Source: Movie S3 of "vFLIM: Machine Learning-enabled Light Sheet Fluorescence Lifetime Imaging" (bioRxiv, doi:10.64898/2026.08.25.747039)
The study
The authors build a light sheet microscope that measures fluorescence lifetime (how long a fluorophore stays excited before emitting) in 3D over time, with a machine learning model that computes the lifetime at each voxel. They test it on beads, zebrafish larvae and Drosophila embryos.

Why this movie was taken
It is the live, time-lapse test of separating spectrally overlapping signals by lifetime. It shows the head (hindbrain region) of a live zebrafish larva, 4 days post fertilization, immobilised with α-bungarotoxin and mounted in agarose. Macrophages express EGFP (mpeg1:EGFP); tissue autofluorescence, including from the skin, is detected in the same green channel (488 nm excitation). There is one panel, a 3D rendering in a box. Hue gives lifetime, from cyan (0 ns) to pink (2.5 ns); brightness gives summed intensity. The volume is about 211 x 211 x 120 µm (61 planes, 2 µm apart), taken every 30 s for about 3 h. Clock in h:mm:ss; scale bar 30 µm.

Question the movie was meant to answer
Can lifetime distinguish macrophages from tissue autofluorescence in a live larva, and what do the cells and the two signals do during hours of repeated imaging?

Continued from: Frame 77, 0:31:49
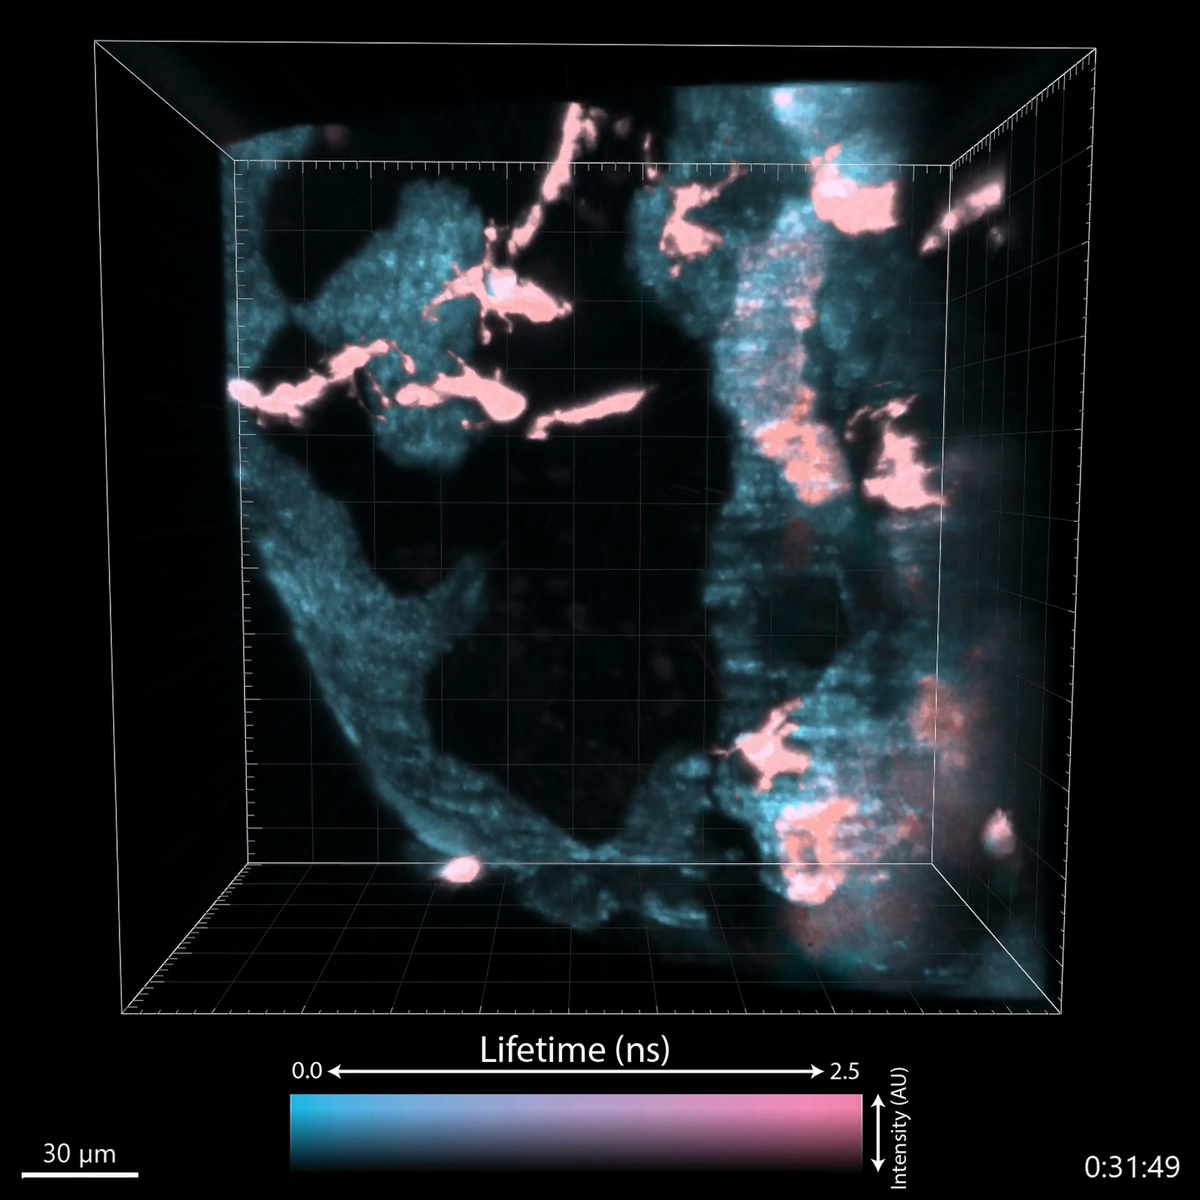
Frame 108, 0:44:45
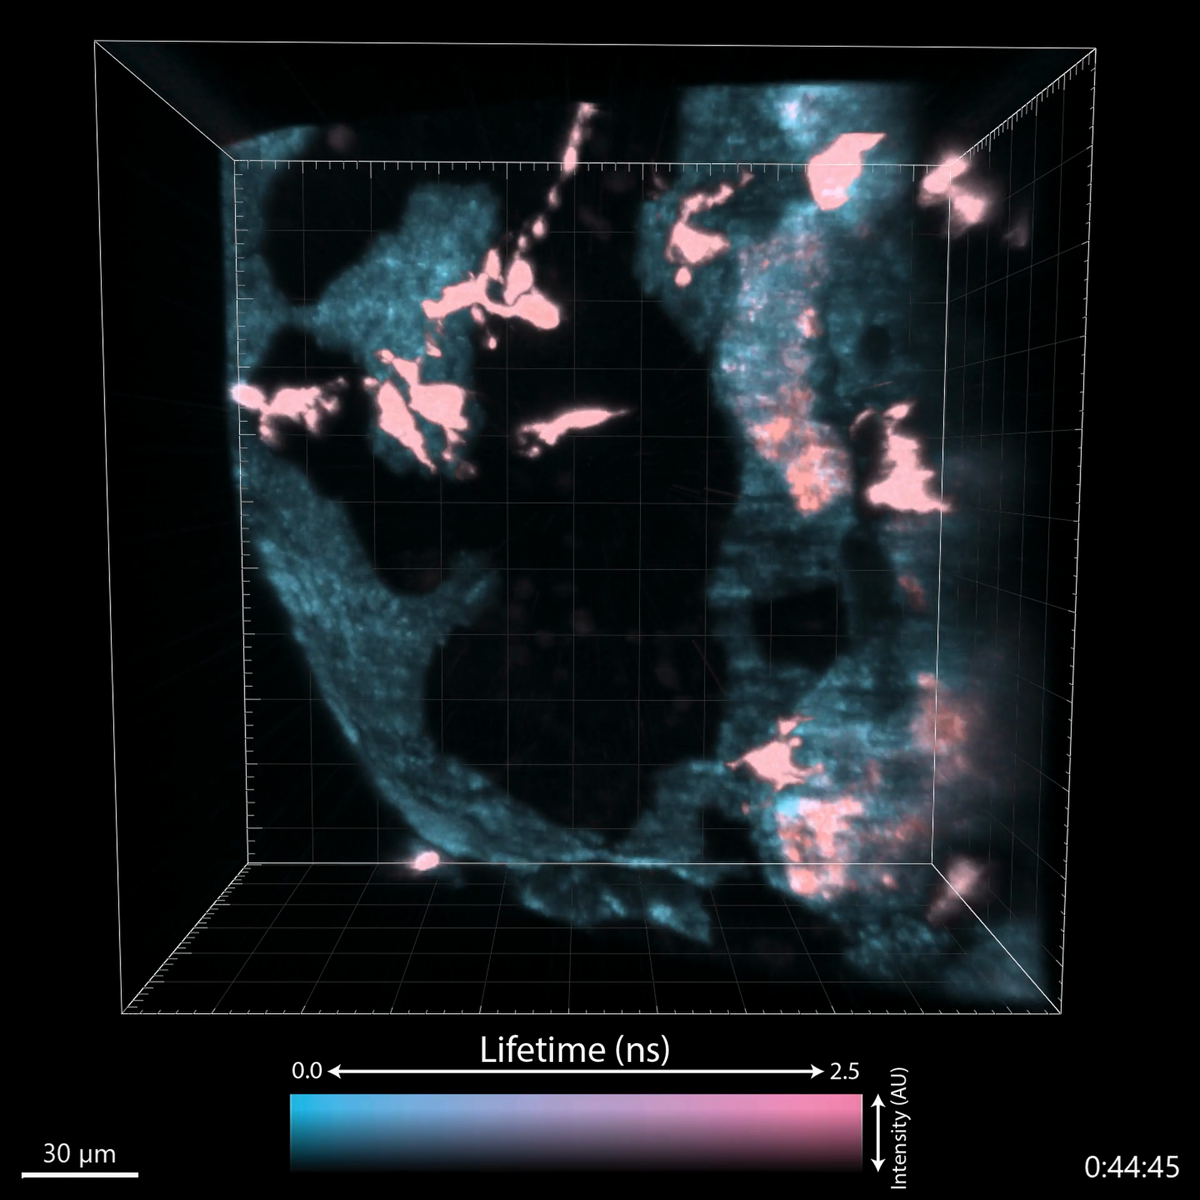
Two macrophages now come to share the isolated patch, which my earlier focus on one scouting cell did not anticipate. The teardrop cell's rounded end withdraws about 13 µm as its cytoplasm fills the lobe it had sent over the patch, probably pushed by rear actomyosin contraction. From about 0:36 its neighbour's arm bends across the patch with a thin tip, then thickens into a second body, and by about 0:40 that body has parted from the rest of the neighbour. The two thick lobes at the patch's lower edge are therefore probably two cells lying side by side; the newcomer may have overlapped the neighbour from the start.

The star-shaped cell above spreads a lateral arm, while the forked arm ending beside it thins to a string of beads and its tip rounds into a bulb about 6-8 µm wide by 0:42. Such pearling is typical of a membrane tube losing cytoskeletal support, so this arm is probably draining.

The blocky cell near the upper edge rounds up early, holds that shape for minutes, then extends a pointed front in the last two minutes, again pausing before re-aiming.

The short-lifetime sheets largely keep their layout but have lost about a third of their brightness; both signals remain distinct after 45 minutes of imaging.

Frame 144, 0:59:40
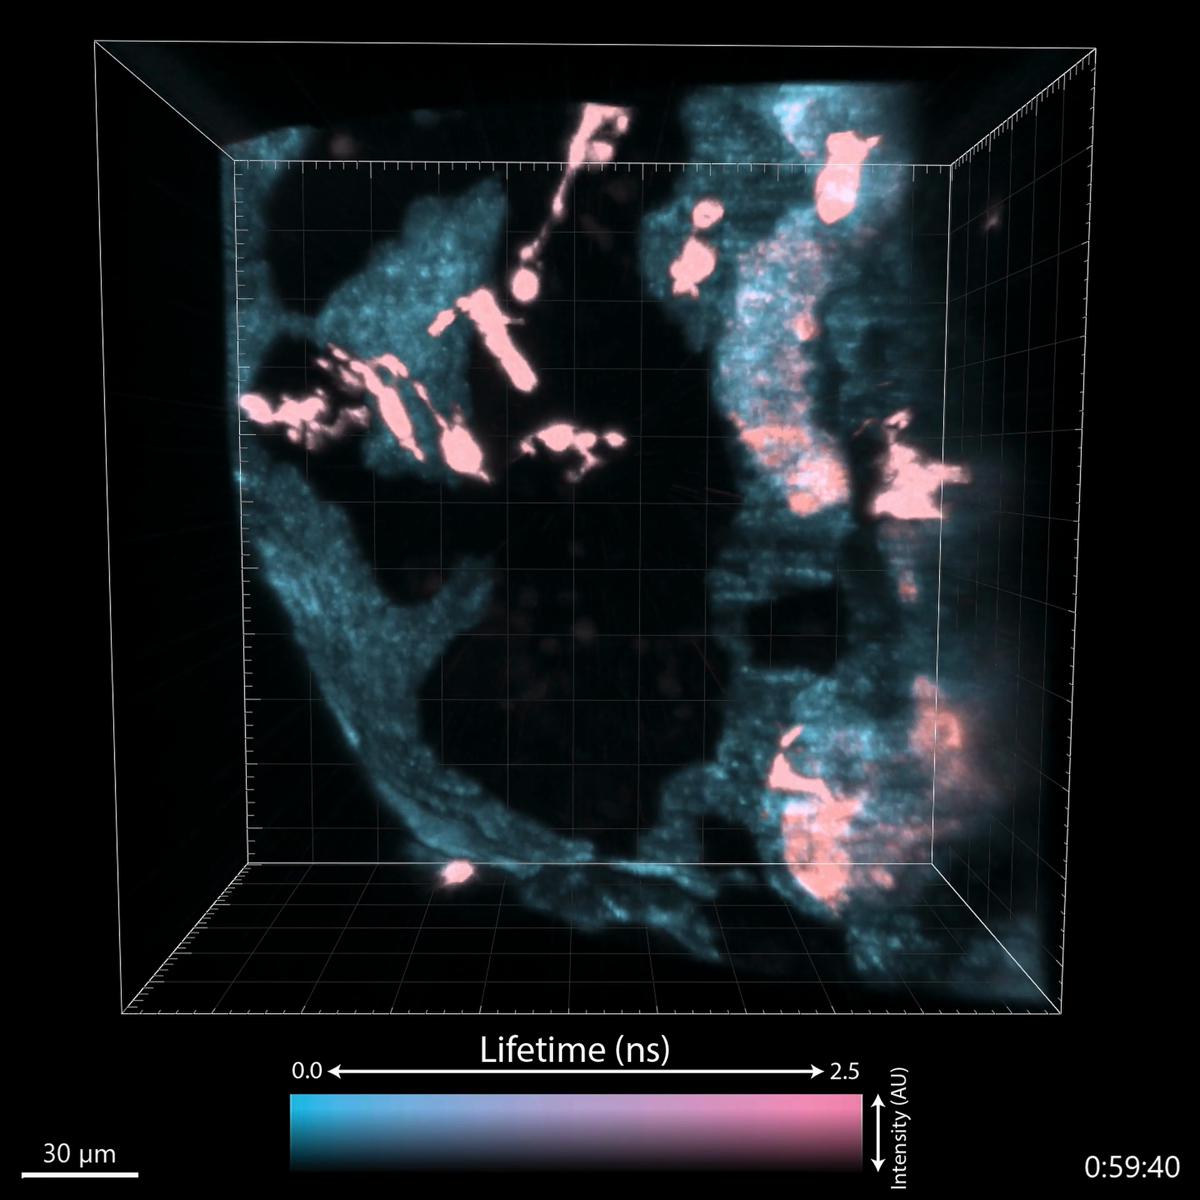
The macrophages keep switching between compact and extended states, and one now redirects almost its whole body. The star-shaped cell held its side arms for about seven minutes, then pushed out a lobe on a new side from about 0:54. It ends as a straight rod about 27 µm long with most side arms gone, probably because one actin-driven front outcompeted the others.

The rod has pulled clear of the round bulb, which stays tethered to the mass at the upper margin. The tether became more continuous as that mass thickened, so bulb and tether look like a neighbour's persistent process rather than an arm of the star-shaped cell.

On the isolated patch, the two lobes separated into spindles, as expected of two cells. The nearby elongated cell shortened, then branched, while the once ring-shaped cell over the broad sheet drew in its branches and became a rounded body with small lobes. Two far-margin cells vanished, probably by leaving the volume; the lower one first brightened and rounded.

The short-lifetime sheets stay in place, although the patch's upper lobe sharpens into a corner, and the two lifetimes remain distinct after an hour.

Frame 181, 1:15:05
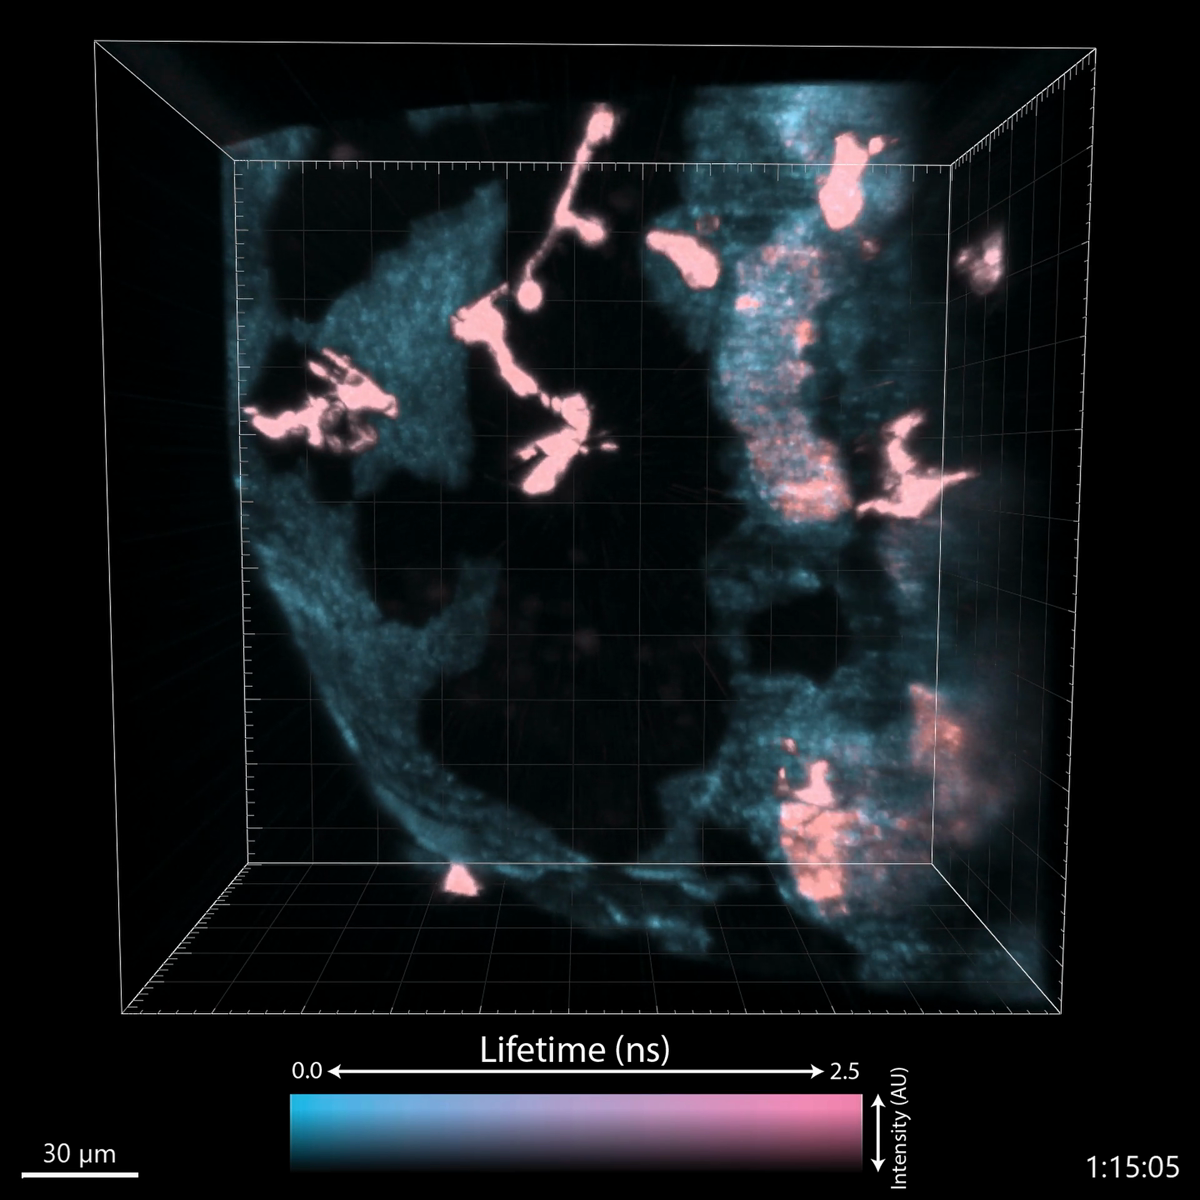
A macrophage now leaves the isolated patch by following a process it sent ahead, the clearest body migration so far. By about 1:05 a hair-thin strand bridges it to the neighbouring branched cell. The body then stretches along the strand and its rear lets go of the patch, so by 1:15 it lies some 20 µm away against that neighbour. Actin-driven protrusion and rear actomyosin contraction probably move it; contact could guide it, but one meeting cannot prove attraction. The other spindle withdraws the opposite way, back against the cell whose arm first brought it onto the patch, which supports two separate cells.

The rod bends, and its tip appears to reach the same pair, although overlap in depth could mimic contact. The tether above keeps its bulb but grows a side branch that thickens, supporting a persistent process. Over the broad sheet, the once ring-shaped cell stays round for minutes beside a small ring-like lobe, perhaps a vacuole, then extends toward that side branch in the last 90 seconds.

The isolated patch becomes angular as the sheets dim to about half their starting brightness. Brief short-lifetime smears beside cells at 1:04 probably reflect motion or measurement error; otherwise the two lifetimes stay distinct.

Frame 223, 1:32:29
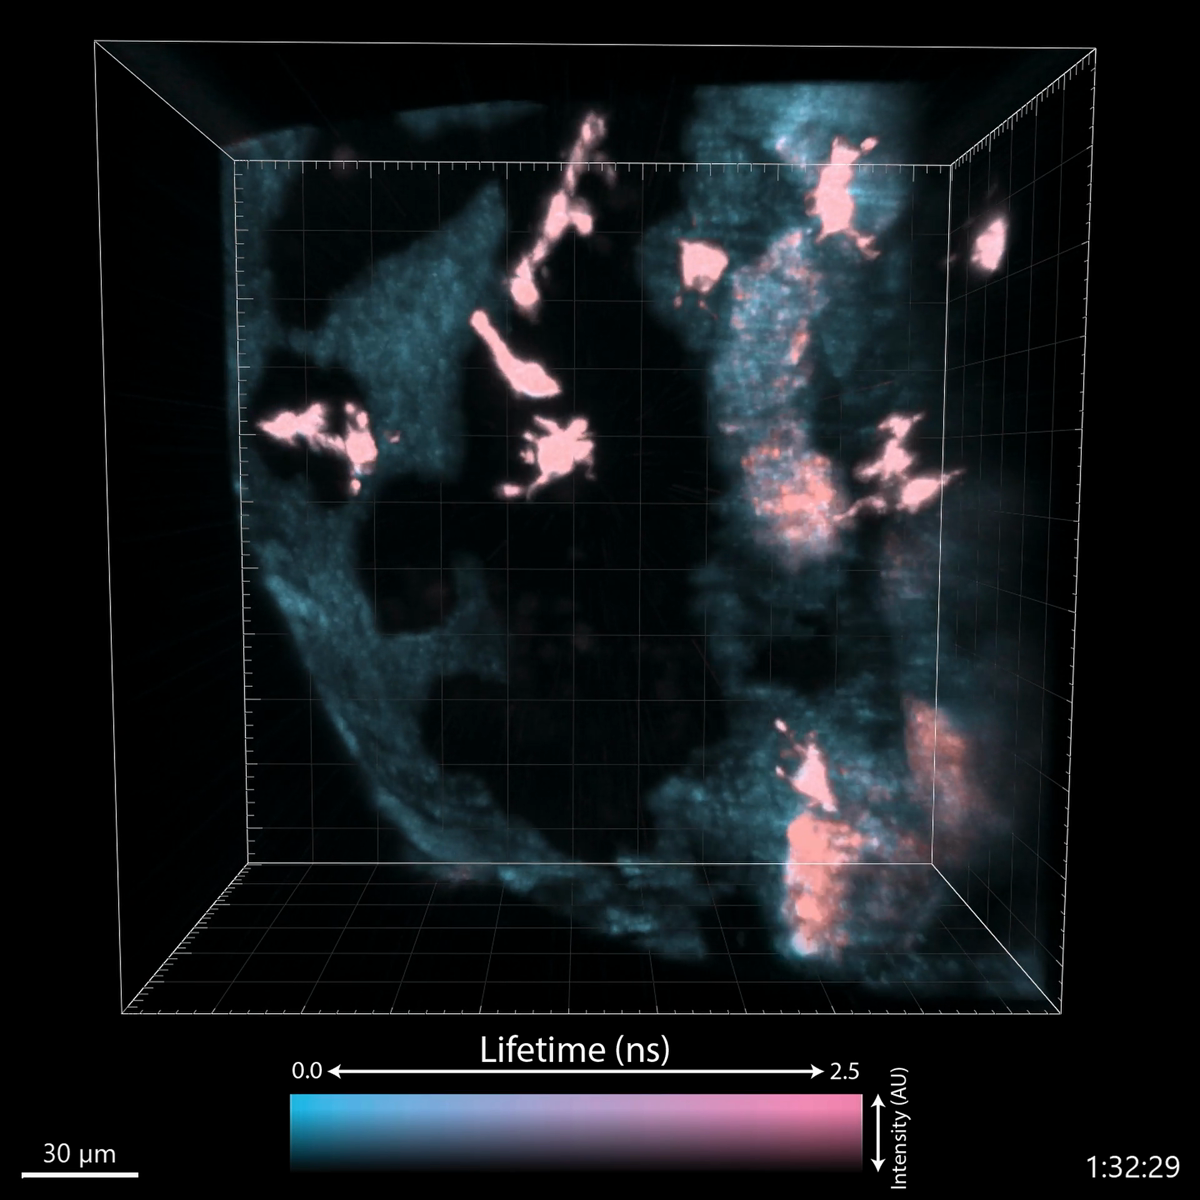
The macrophages again fill processes they had already laid out, and here two cells shift much of their cytoplasm from one end to the other. The tethered cell kept its bulb in place while the hair-thin link thickened. From about 1:26 it is a continuous beaded arm, and by 1:32 the mass lies beside the bulb while its upper end is thin and broken. This supports a persistent process being refilled, probably by actin-driven advance and rear contraction.

Before that, from about 1:19 to 1:22, a fine strand joined the tethered cell's side branch to the extended cell over the broad sheet, suggesting brief contact. That cell then drew in its arm and became blocky.

The rod re-grew side arms at the patch edge, then lost them between 1:26 and 1:29 as its lower end swelled. The pair it had seemed to touch drew away and compacted into one spiky body about 15 µm wide. Its footprint, about 165 µm² against nearly 200 µm² for the two cells before they met, suggests both are packed together.

The short-lifetime sheets keep their area while dimming below half their starting brightness, whereas the mottled long-lifetime material dims little. Such selective loss fits bleaching better than drift in depth. Short-lifetime smears at 1:29 recall the earlier measurement error.

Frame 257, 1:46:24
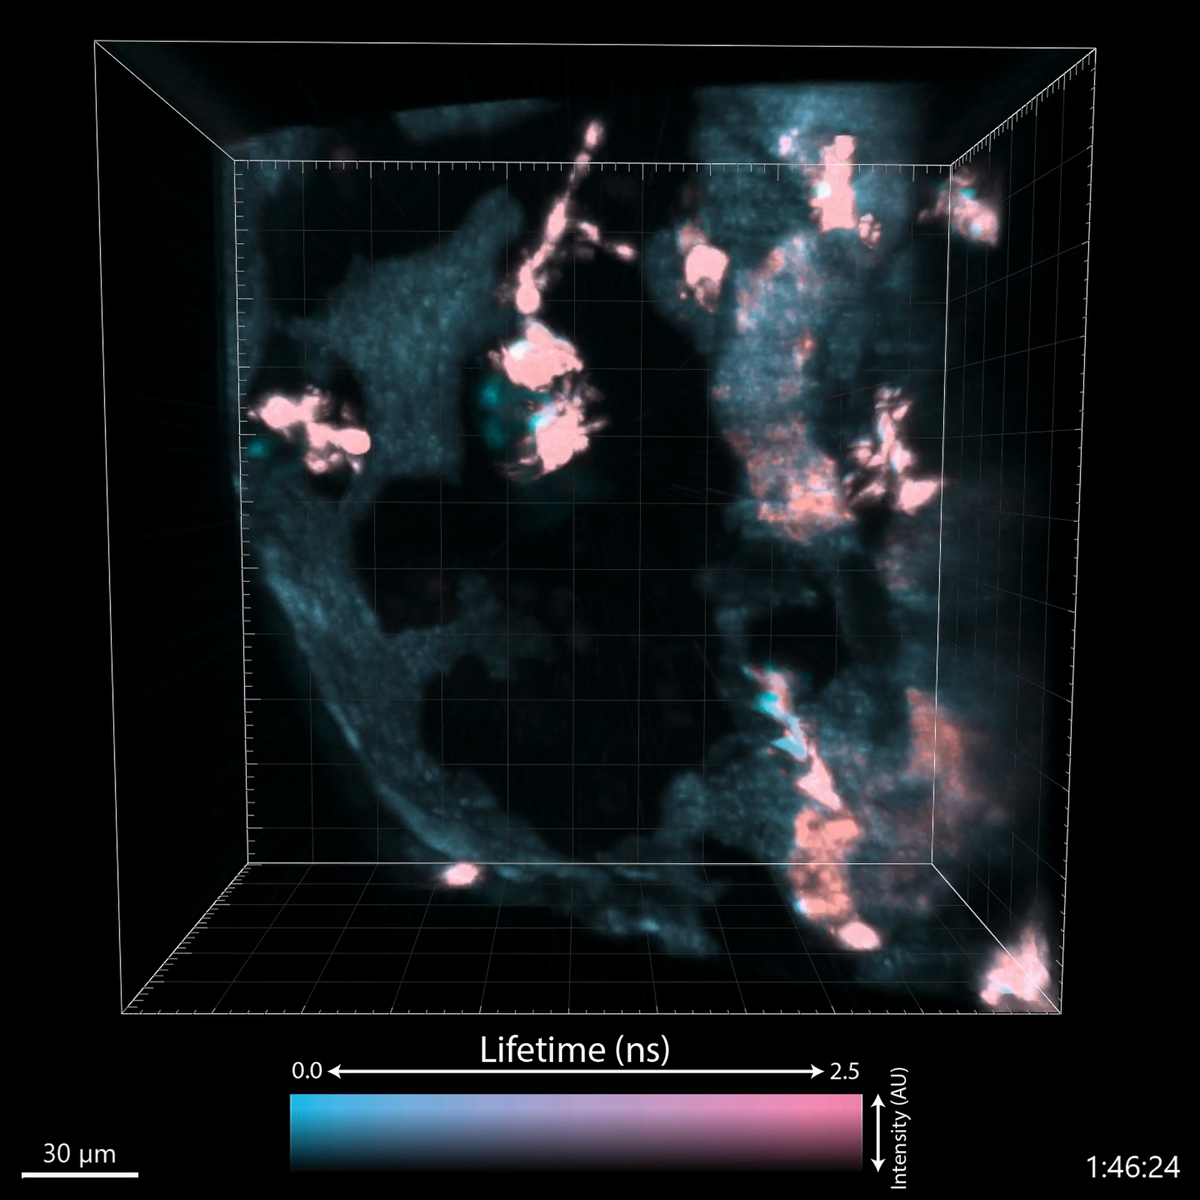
The rod-shaped macrophage now finishes moving its cytoplasm into its lower end. Within about 2.5 minutes, the 27 µm rod becomes an oval roughly 18 µm long, leaving a thin, knob-tipped tail. Rear actomyosin contraction probably drives this, while residual adhesion holds the tail. The tail briefly thickens around 1:42, then shortens as the body spreads lobes. Its spiky neighbour stays in place and keeps probing with fine processes; their closeness does not prove contact.

The tethered cell thins its upper mass and lengthens a beaded side branch to about 15 µm, while its bulb remains anchored. The blocky cell gains a persistent dim lobe, either a thin protrusion or a vacuole. A cell about 17 µm wide appears at the lower corner from 1:35, probably by crawling in. The small cell below the curved sheet, which had faded, is bright again in the same place, so it probably straddles the volume's edge.

At 1:46, short-lifetime smears and ragged outlines affect several distant cells together, so this is probably larval motion or reconstruction error. The sheets keep their general layout, but the isolated patch draws its upper corner out into a blunt arm.

